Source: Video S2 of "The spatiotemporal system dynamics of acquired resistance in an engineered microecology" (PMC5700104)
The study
The authors engineered two non-motile E. coli strains, a "killer" that constantly makes the diffusible quorum-sensing molecule AHL, and a "prey" carrying a circuit in which AHL bound to LuxR switches on lysis protein E. Arabinose and IPTG induce LuxR in the prey. They film growth on plates to study how the strains interact in space and time.

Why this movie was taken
It is a control without killer cells. Prey (strain DZ10) was spread evenly over a rich LB agar plate containing arabinose (0.5%), IPTG (2 mM), doxycycline, ampicillin and chloramphenicol, and left to dry; then 7 µl of AHL (160 µg/ml) was dotted at the centre in place of the killer. The plate (probably 8.5 cm across) was imaged at 37 °C on a flatbed scanner, one frame per hour; the printed clock runs from 0 to 58 hr. This is a scan of the whole plate, not fluorescence. Red tint is probably a computed overlay marking recent change in brightness; the methods describe it by name only for Videos S1 and S4.

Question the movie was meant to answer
When AHL alone is placed at the centre, where and when does prey growth appear across the plate?

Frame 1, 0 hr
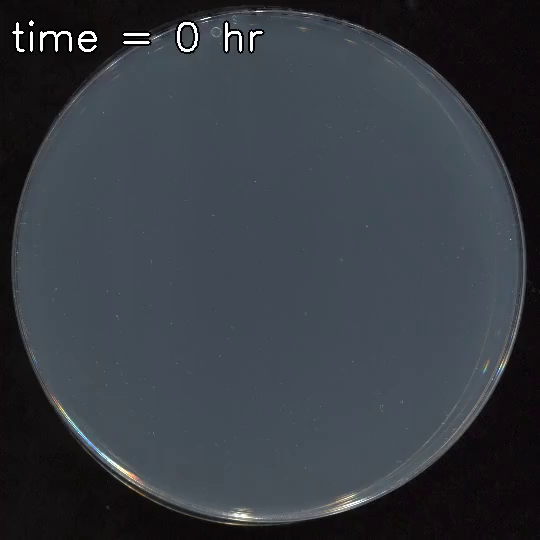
The system is a field of non-motile prey *E. coli* spread over rich agar, with a chemical death signal placed at its centre. Arabinose and IPTG make the prey produce LuxR, and the antibiotics presumably keep the circuit plasmids in the cells. AHL is small enough to diffuse through agar and across bacterial envelopes. Inside a prey cell it binds LuxR, and the complex switches on lysis protein E. In its native phage, E blocks a step in cell-wall precursor synthesis, so growing cells burst as they try to extend their walls.

Because the cells cannot swim, any pattern should reflect local growth and lysis. With no killer to replenish it, this single AHL dose can only spread, dilute and perhaps decay. The experiment therefore asks how far, and for how long, a finite dose holds prey below visible density. A rough estimate for a molecule this size is about a centimetre of spread in half a day, against a plate radius of about four.

At 0 hr the prey have not formed a visible lawn: the agar is equally clear at the centre and toward the rim. The inoculum is still too thin to scatter detectable light, and the AHL itself is invisible, so neither killing nor survival can be read yet.

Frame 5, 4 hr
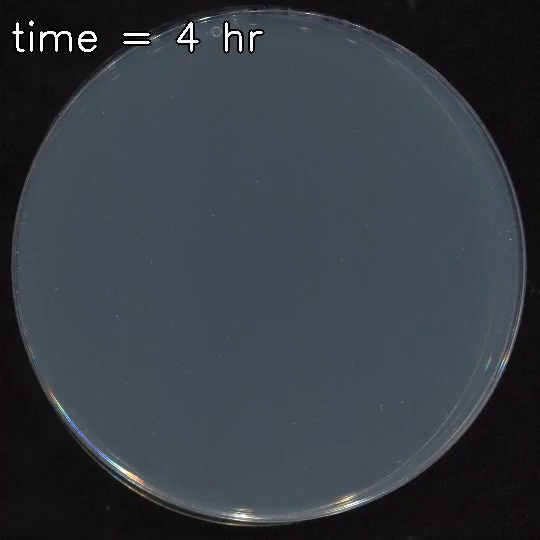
The prey remain below visible density everywhere on the plate. Through 4 hr the agar stays as clear near the rim, where little AHL should have arrived, as at the centre, so the clear centre cannot yet be credited to lysis.

The lack of a lawn even far from the dose probably reflects a thin inoculum and slow early growth. Cells just spread and dried on agar have to leave lag phase, and these also face three antibiotics and the cost of making LuxR. Unhindered *E. coli* on rich medium at 37 °C can double in under half an hour, but even several doublings of a sparse inoculum can scatter too little light for a flatbed scanner.

Meanwhile the AHL has probably spread about half a centimetre by diffusion. It therefore gets a head start, reaching prey near the centre while they are still few.

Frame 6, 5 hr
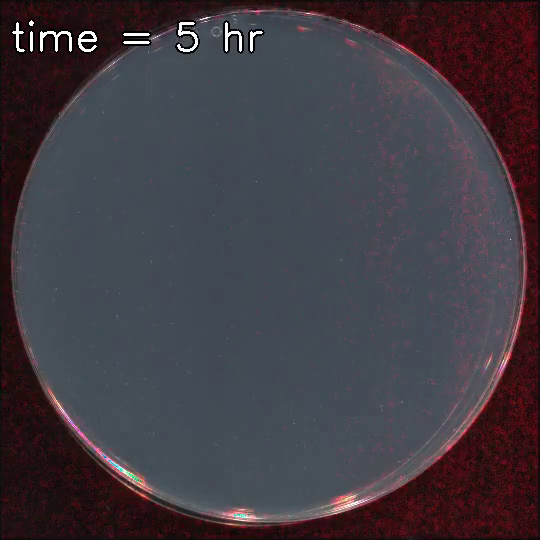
The prey have still not built a visible lawn. The agar is as clear as it was an hour ago, both near the rim and at the centre, so neither growth nor AHL-driven lysis can be read yet. The computed change signal first appears in this frame, speckling one side of the plate, but it is at least as strong on the bare background outside the dish, where no cells live. It therefore reports scanner or lighting drift, not prey growth.

Five hours without a visible lawn still fits a sparse inoculum that is leaving lag or dividing below the scanner's detection limit. Any survivors would be multiplying exponentially, so the lawn could become visible rather abruptly once it is dense enough to scatter light. Near the centre, AHL-bound LuxR may already be driving protein E in the prey, but lysis of so few cells would leave no visible trace.

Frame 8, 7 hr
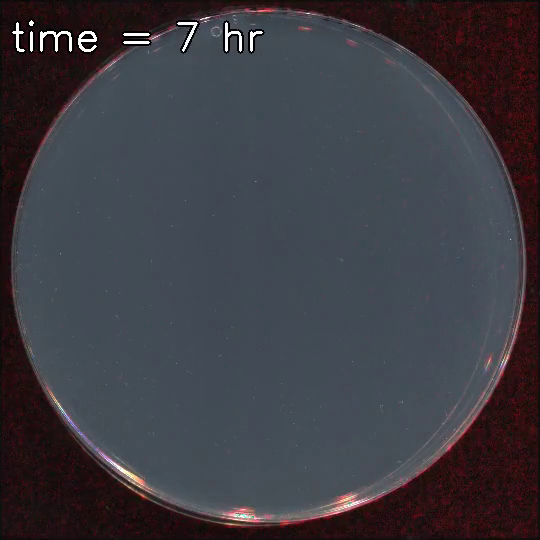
The prey still have not reached visible density anywhere. From 5 to 7 hr the agar stays equally clear at the centre and near the rim. The speckling seen on one side at 5 hr has faded and left no haze behind. A growing lawn would have persisted and thickened, which supports reading that signal as scanner drift.

The longer silence says something about the prey near the rim, where AHL should still be scarce. Seven hours at a half-hour doubling would multiply cells about ten-thousand-fold, so these prey probably started very sparse, had a long lag, or are dividing more slowly under the antibiotics and circuit load. Leaky protein E expression without AHL could also slow them, but nothing here separates these causes.

Meanwhile the AHL has probably spread roughly 0.7 cm from the centre. Any lysis there remains unreadable until prey elsewhere form a lawn for comparison.

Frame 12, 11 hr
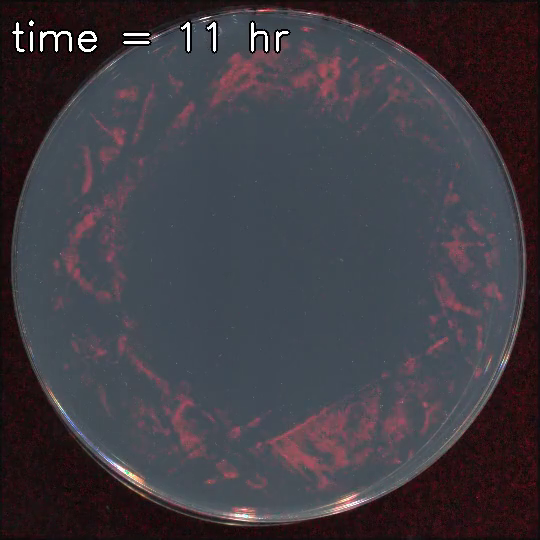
The prey lawn has emerged, and it emerged as a ring. Growth is barely detectable at 9 hr and strengthens at 10 and 11 hr, as expected for exponentially dividing cells crossing the detection limit. Unlike the earlier drift, this change signal forms patches inside the dish that persist in place and intensify.

Prey within about 2.5 cm of the dose remain below visible density. AHL-bound LuxR driving protein E is the likely reason: the clear zone surrounds the dose on every side, and prey elsewhere now show the plate supports growth. My spread estimates described the bulk of the AHL and understated its reach; LuxR can respond to nanomolar AHL, so the dilute leading tail may suffice.

The streaks and one straight edge probably record the spreader's strokes, since non-motile cells grow where they were deposited. Uneven seeding may therefore shape parts of the boundary, and sparse seeding may explain the bare outermost margin, where AHL should be lowest.

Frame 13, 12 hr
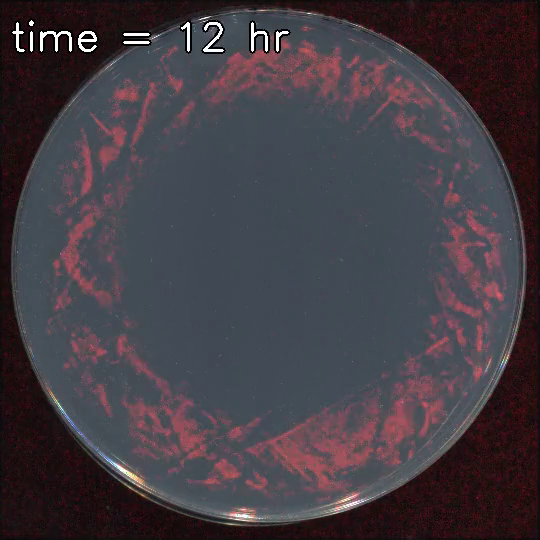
The prey lawn is filling in within its ring rather than invading the clear zone. Over this hour existing patches intensify and merge, and new ones appear in the gaps and farther toward the rim. Because these cells cannot swim, the newly visible patches are probably thinly seeded areas whose resident prey needed another doubling or two to become detectable. That supports sparse seeding, rather than lysis, as the reason for the delay farther out, though a bare outermost margin remains.

The inner boundary stays roughly 2.5 cm from the dose. Without lysis, prey just inside it should be appearing too, so AHL-bound LuxR is probably still driving enough protein E there to offset division. Some innermost patches on one side look slightly fainter than at 11 hr. Since the overlay probably reports recent change, that could mean slower growth as AHL arrives, and does not by itself show lysis.

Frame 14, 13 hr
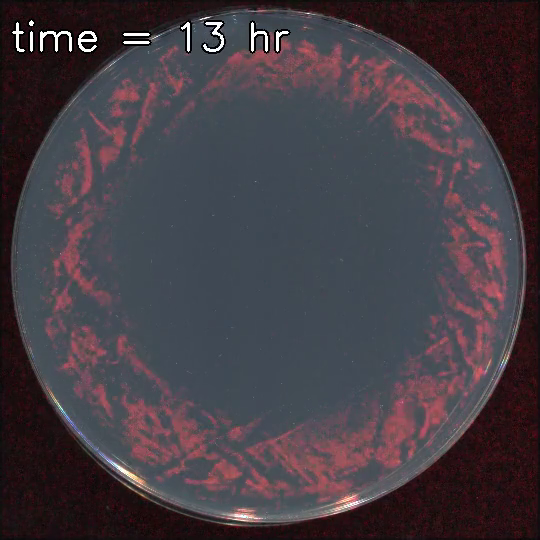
The prey keep filling the rim side of the ring, while those facing the dose have stopped gaining. Between 12 and 13 hr, gaps near the rim fill in and new patches appear farther out, as expected if thinly seeded prey there are still dividing. The change signal fades from the innermost patches on several sides, including along the straight spreader edge, but the pale haze beneath them does not dim. That signal compares each scan with an earlier one, so its loss marks growth that has levelled off, not a lawn that has vanished.

AHL is the likely cause, acting through LuxR and protein E in prey that had already become visible. On the study's AHL-free plate (Video S3, same inducers), the lawn covers the centre and is still gaining at this hour. Nutrient exhaustion fits poorly, because the prey that stop first are among the thinnest.

A steady haze could mean arrested cells or lysis balancing division. It could also include dead cells, since lysed "ghosts" were held to keep adding turbidity in another E-lysis circuit (PMC2912849).

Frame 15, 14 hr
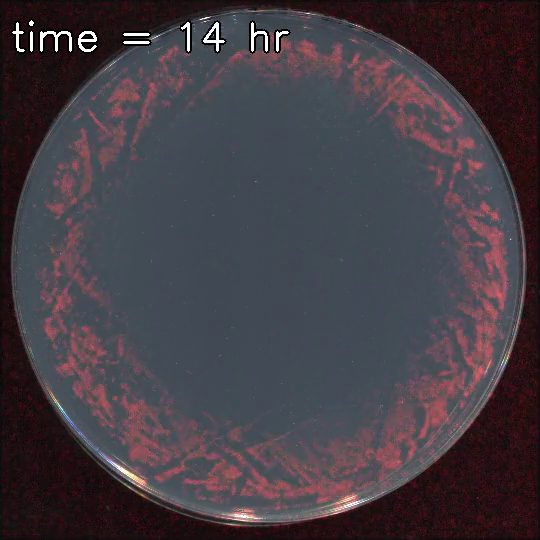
The prey's stall spreads outward from the dose: the change signal fades along much of the ring's inner side, by about 3 mm on some sides, while patches near the rim persist or strengthen. It cuts into patches that were gaining an hour ago, including the lawn beside the straight spreader edge. The haze left there stays as bright as before, so the prey have stopped increasing rather than disappeared.

Distance from the dose sets how much lawn is made as well as when it stops. About 2.5 cm out, the haze is roughly a quarter as strong as at the same radius on the AHL-free plate (Video S3), but at 3.5 cm it is about 70%. On that plate most of the lawn still shows gain at 14 hr. This supports AHL-bound LuxR and protein E as the brake on the inner prey, with a stronger, earlier effect where AHL is higher.

Diffusion should carry a fixed AHL concentration outward by only about 1 mm per hour at this radius. The faster spread of the stall may reflect prey crossing a threshold almost together, after a delay for LuxR and E to accumulate.

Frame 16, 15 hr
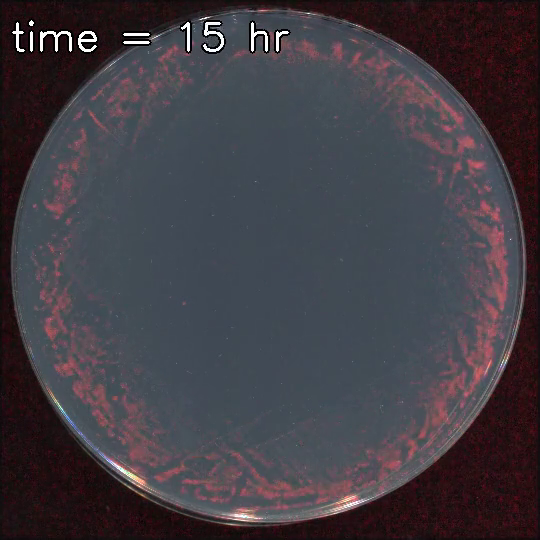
The prey's active growth is shrinking to a belt near the rim. Over this hour the inner side of the ring loses its change signal by roughly another 3 to 5 mm in many places, while rim-side patches keep their signal and a few small new ones appear farther out on one side. The vacated zone stays paler than the clear centre and does not dim, so the prey biomass remains in place, living or dead.

AHL still best explains why the inner prey stopped first and thinnest. It need not explain the whole stall, because on the AHL-free plate (Video S3) the change signal is now also breaking up in patches, including around the centre. Prey carrying this circuit therefore seem to reach a growth limit by themselves at about this age.

Two brakes probably overlap: an AHL-driven one that acts early near the dose, and an AHL-independent one that is now catching up with the rest. Their combination could make the stall sweep outward faster than the roughly 1 mm per hour expected of an AHL front.

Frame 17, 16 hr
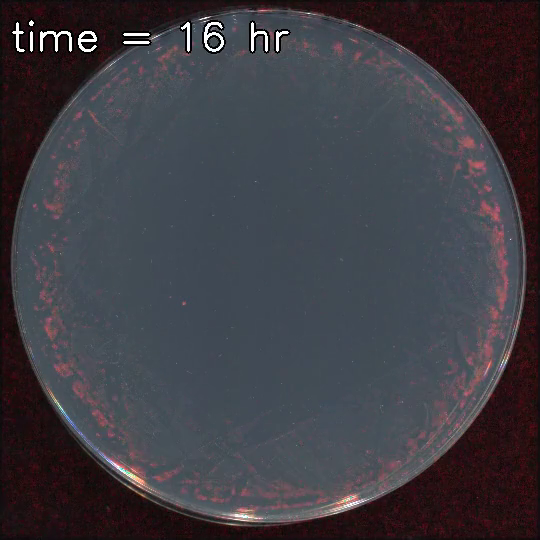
The prey are now slowing even near the rim. Between 15 and 16 hr the change signal fades along most of the inner ring again, and the remaining belt thins and breaks up, lasting longest in patches closest to the dish wall. Pale haze and fine streaks stand where patches were growing.

The rim prey stop at about the same hour with or without AHL: on the AHL-free plate (Video S3) the lawn stalls across the whole dish at about 15 to 16 hr. AHL's own contribution is clearest near 2.5 cm from the dose, where prey stopped two to three hours earlier than at that radius without AHL.

The AHL-independent stop could come from protein E leaking from the uninduced promoter, circuit burden, or nutrient and waste effects. In another circuit with E behind a lux promoter, dense cells lysed even without LuxR, probably because plasmid copy number rose (PMC2912849).

A tiny point inside the clear zone, about 1.5 cm from the dose, brightens between 14 and 16 hr. It is probably a colony growing despite AHL, perhaps through a circuit mutation, although debris is not excluded.

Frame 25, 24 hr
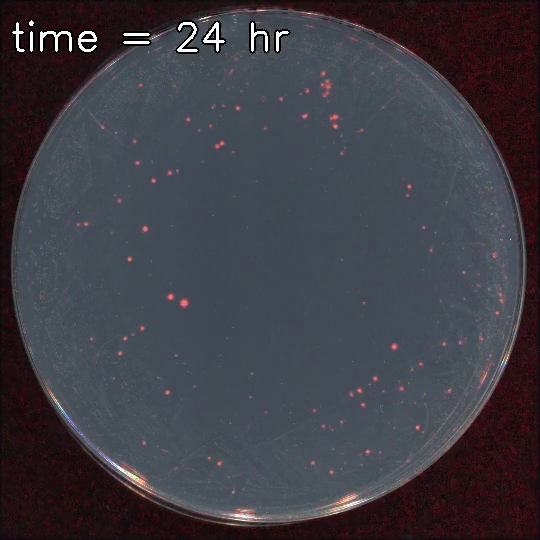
The plate has switched from a stalled lawn to scattered prey colonies. The last active belt near the rim faded by about 19 hr, leaving pale haze. From 17 hr discrete colonies emerged and enlarged in place, reaching roughly a hundred by 24 hr, so the point flagged at 16 hr is a colony.

These colonies need not be escapers from AHL. On the AHL-free plate (Video S3) similar colonies appear from the same hours above the same kind of stalled haze, and are at least as numerous. They are probably prey freed from whatever stopped the lawn without AHL. Mutants with a broken E circuit fit, because leaky E expression is known to select inactivating mutations (PMC5405515); plasmid loss or late-waking survivors remain possible. Since colonies grow amid the haze, some nutrients must remain.

AHL shows instead in where colonies are missing. None lie within 1.5 cm of the dose and about five within 2 cm, against more than forty in that central area without AHL. Prey there were probably stopped after few divisions, leaving few cells to yield colonies. Several of the largest colonies sit near the old lawn's inner edge, perhaps because they started early or face little competition.

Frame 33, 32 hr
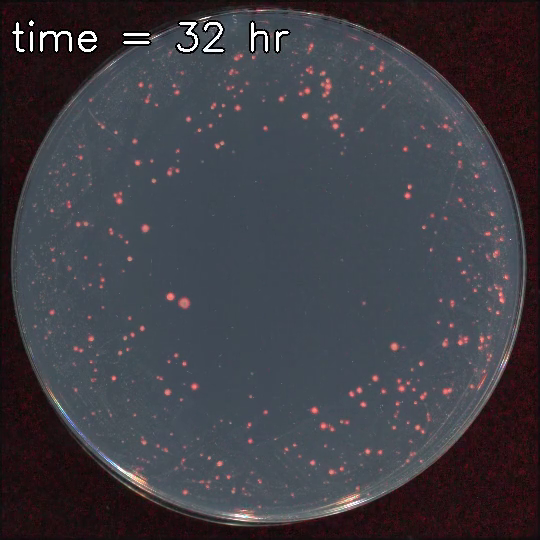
Prey colonies keep emerging steadily rather than in a single burst. By 32 hr there are roughly twice as many as at 24 hr, almost all within the old lawn's footprint and often crowded near the rim. The zone around the dose remains essentially empty, and the faint spot about 1.7 cm out widens only slowly, from about 0.4 to 0.5 mm.

Colony numbers follow where prey multiplied before stalling. On the AHL-free plate (Video S3), where the lawn had covered the centre too, colonies are about three times as numerous and fill the centre. Within 2.4 cm of the dose the comparison is about thirty here against more than three hundred. This supports variants, such as circuit mutants, arising in proportion to division, with AHL setting how much division took place.

The staggered emergence suggests that the haze still holds living cells, perhaps mutating as slow division continues. Plasmid loss as antibiotics weaken could also release cells late. Falling AHL is not needed, since the same steady emergence occurs without it.

The largest early colony now brightens mainly at its margin, as expected when interior cells run short of nutrients. A few small colonies on the inner edge have nearly stopped.

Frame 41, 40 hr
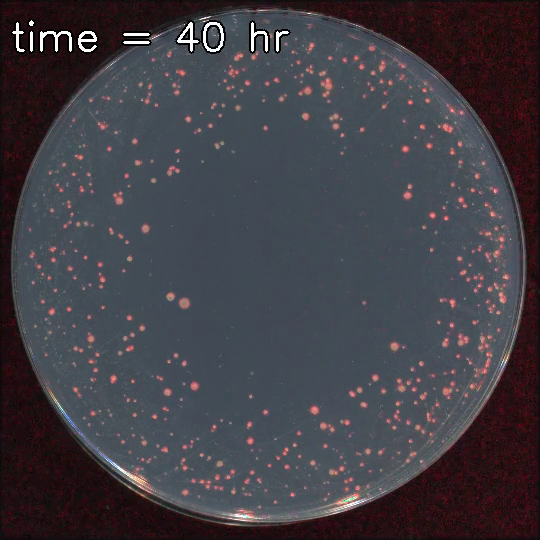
The prey colony population is turning over: young colonies gain most while some of the oldest slow. Between 32 and 40 hr, new colonies keep appearing across the old lawn's footprint, from roughly 240 to 300, and total colony area rises by about half. Several colonies that were tiny on the inner edge enlarge clearly, whereas the pair nearest the dose widens by less than a tenth.

Because young colonies thrive only millimetres from slow ones, the slowing is probably local, as nutrients run short and waste builds up beneath each colony, rather than plate-wide starvation. It also reaches large colonies, so partial relief from the circuit is not needed to explain every stall.

The haze has not thickened into a lawn, and it stays arrested on the AHL-free plate (Video S3) as well, so its arrest is not evidence that AHL still acts. Rare variants still fit best, although plasmid loss would look the same.

The empty centre is AHL's lasting mark, because without AHL colonies fill that region. Either too few viable prey survived the early exposure, or AHL still suppresses any that did.

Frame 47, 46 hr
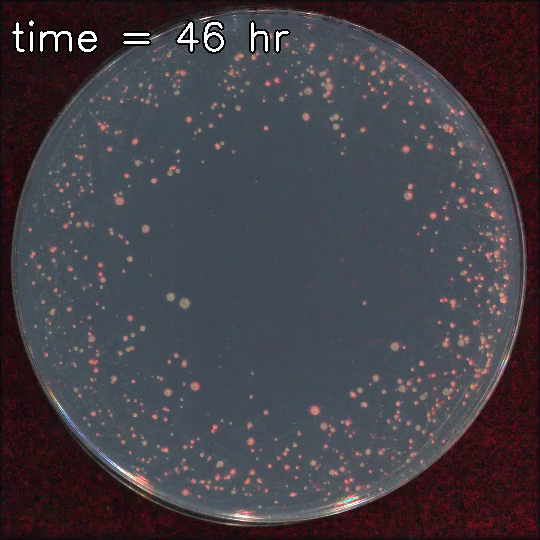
The prey colonies are slowing individually, but the population is still gaining. Between 40 and 46 hr a typical colony widens from about 0.7 to 0.8 mm, roughly half the earlier rate, and the change signal fades gradually in many. Yet about forty more colonies become visible and total colony area rises by about a quarter, the same gain per hour as over the previous interval.

The slowdown is strongest on the inner side of the old lawn. Colonies there add little area, whereas smaller ones nearer the rim, many of them younger, add proportionally more. Crowding therefore is not yet the main limit; age and local depletion beneath each colony fit better, with drying agar a possible contributor. The pair nearest the dose is split: the larger member has almost stopped, while the smaller one still widens from about 1.4 to 1.6 mm.

The haze has not regrown and the centre stays empty, so the AHL-imposed pattern persists. Whether AHL still acts there, or too few viable prey remain, is unresolved.

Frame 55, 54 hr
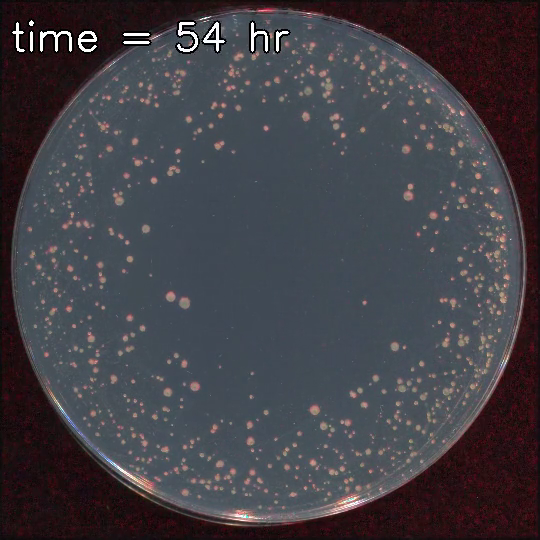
The prey population now slows as a whole. Between 46 and 54 hr total colony area still rises by about 17%, but the hourly gain is well below that of the previous interval, and roughly forty more colonies become visible. The change signal fades further in the crowded belt near the rim, yet colonies there and on the old lawn's inner edge enlarge by similar fractions, about a fifth. A shared limit therefore fits as well as neighbour competition: falling nutrients, accumulating waste or drying agar.

Division continues in many places. The margins of some well-spaced colonies still brighten, and the smaller member of the pair nearest the dose widens slowly, from about 1.6 to 1.7 mm, while the larger barely changes. The faint spot about 1.7 cm from the dose, on the opposite side, is now a distinct colony about 0.8 mm across, so its cells have been dividing slowly all along.

The haze does not regrow and the central zone otherwise stays empty. Scattered variants, rather than general recovery of the prey, therefore still account for the visible growth, though their genetic cause remains untested.

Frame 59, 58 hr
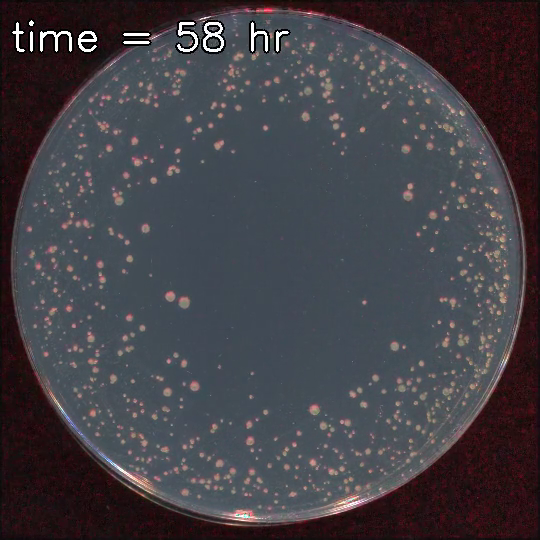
The prey colonies are approaching a plateau but have not quite reached it. Between 54 and 58 hr total colony area rises by only about 5%, few if any new colonies appear, and the small colony about 1.7 cm from the dose stays near 0.8 mm. Most cells have probably slowed or stopped dividing as nutrients and water run short and waste accumulates.

Change signal along one side of many colonies is accompanied by a similar fringe on the dish wall, so slight image misalignment could produce it; slow gain in colony area is the safer sign that some division continues. The AHL-free plate (Video S3), with about three times as many colonies, is closer to its plateau, gaining about 2% over these hours. That fits a nutrient pool shared by more cells.

The haze has not recovered and the centre remains empty, so one AHL dose, without killer cells, left a lasting pattern. Without AHL, by contrast, about five hundred colonies occupy the area within 2.4 cm of the centre, against about thirty-five here. Persistence need not mean that AHL still acts; early lysis or arrest may have left too few viable prey. Replating survivors and re-exposing them to AHL would test whether any resistance is heritable.

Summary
AHL diffuses from the central dose, binds LuxR in prey and switches on lysis protein E, so local prey density should reflect division against lysis. Prey were below visible density through 7 hr and barely detectable at 9 hr. By 11 hr they formed a patchy ring beginning about 2.5 cm from the dose, whereas the AHL-free plate (Video S3, same inducers) had lawn across its centre by then; AHL therefore accounts for the clear zone. Growth then levelled off without visible loss of haze, from the ring's inner side outward between about 12 and 16 hr. AHL probably stopped the inner prey two to three hours early and at a quarter of the AHL-free density, but rim prey stopped when they would have without AHL. Colonies emerged from 17 hr within the old lawn's footprint. They also appear without AHL, in greater numbers, so they are probably variants freed from an AHL-independent brake such as leaky E, rather than escapers from AHL. Their total area grew steadily to 46 hr, then slowed, and was near a plateau at 58 hr. The central zone stayed almost empty throughout.

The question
Prey growth appears away from the AHL, first as a thin outer lawn and later as colonies. The lawn is visible in a ring at 11 hr, and active growth is confined to a belt near the rim by 15 hr and gone by about 19 hr. Colonies emerge from 17 hr, number roughly 100 at 24 hr and 240 at 32 hr, and approach 400 at 58 hr. Most lie beyond about 2 cm from the dose; an early pair sits about 1.5 to 1.7 cm out and one small colony 1.7 cm out. The movie answers where and when clearly. The AHL-free plate adds much of the why: the empty centre and thinner inner lawn depend on AHL, while the rim stall and the colonies do not. Without a lysis readout, killing and arrest cannot be separated.

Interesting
First, prey stop growing and then throw up colonies even without AHL. Leaky E, perhaps amplified as plasmid copy number rises at high density (as in another E-lysis circuit, PMC2912849), followed by circuit mutants, could explain both; moderately sure that the stall is AHL-independent, less sure of the cause. Sequencing colony circuits, testing antibiotic resistance and growing an E-deleted prey on the same plates would test it.

Second, AHL reduced the final lawn in a graded way, from about a quarter of the AHL-free density 2.5 cm out to about 80% near the rim, and colony numbers fell along the same gradient. This could mean that variants accumulate with division, so suppressing division suppresses variants; moderately sure. Several AHL doses, with colony counts compared against lawn density, would test it.

Third, the centre stayed empty to 58 hr, although colonies fill it on the AHL-free plate. Either few viable prey remain or AHL persists; unsure which. Plating agar plugs, assaying their AHL and reseeding the centre with fresh prey and with colony isolates would tell.

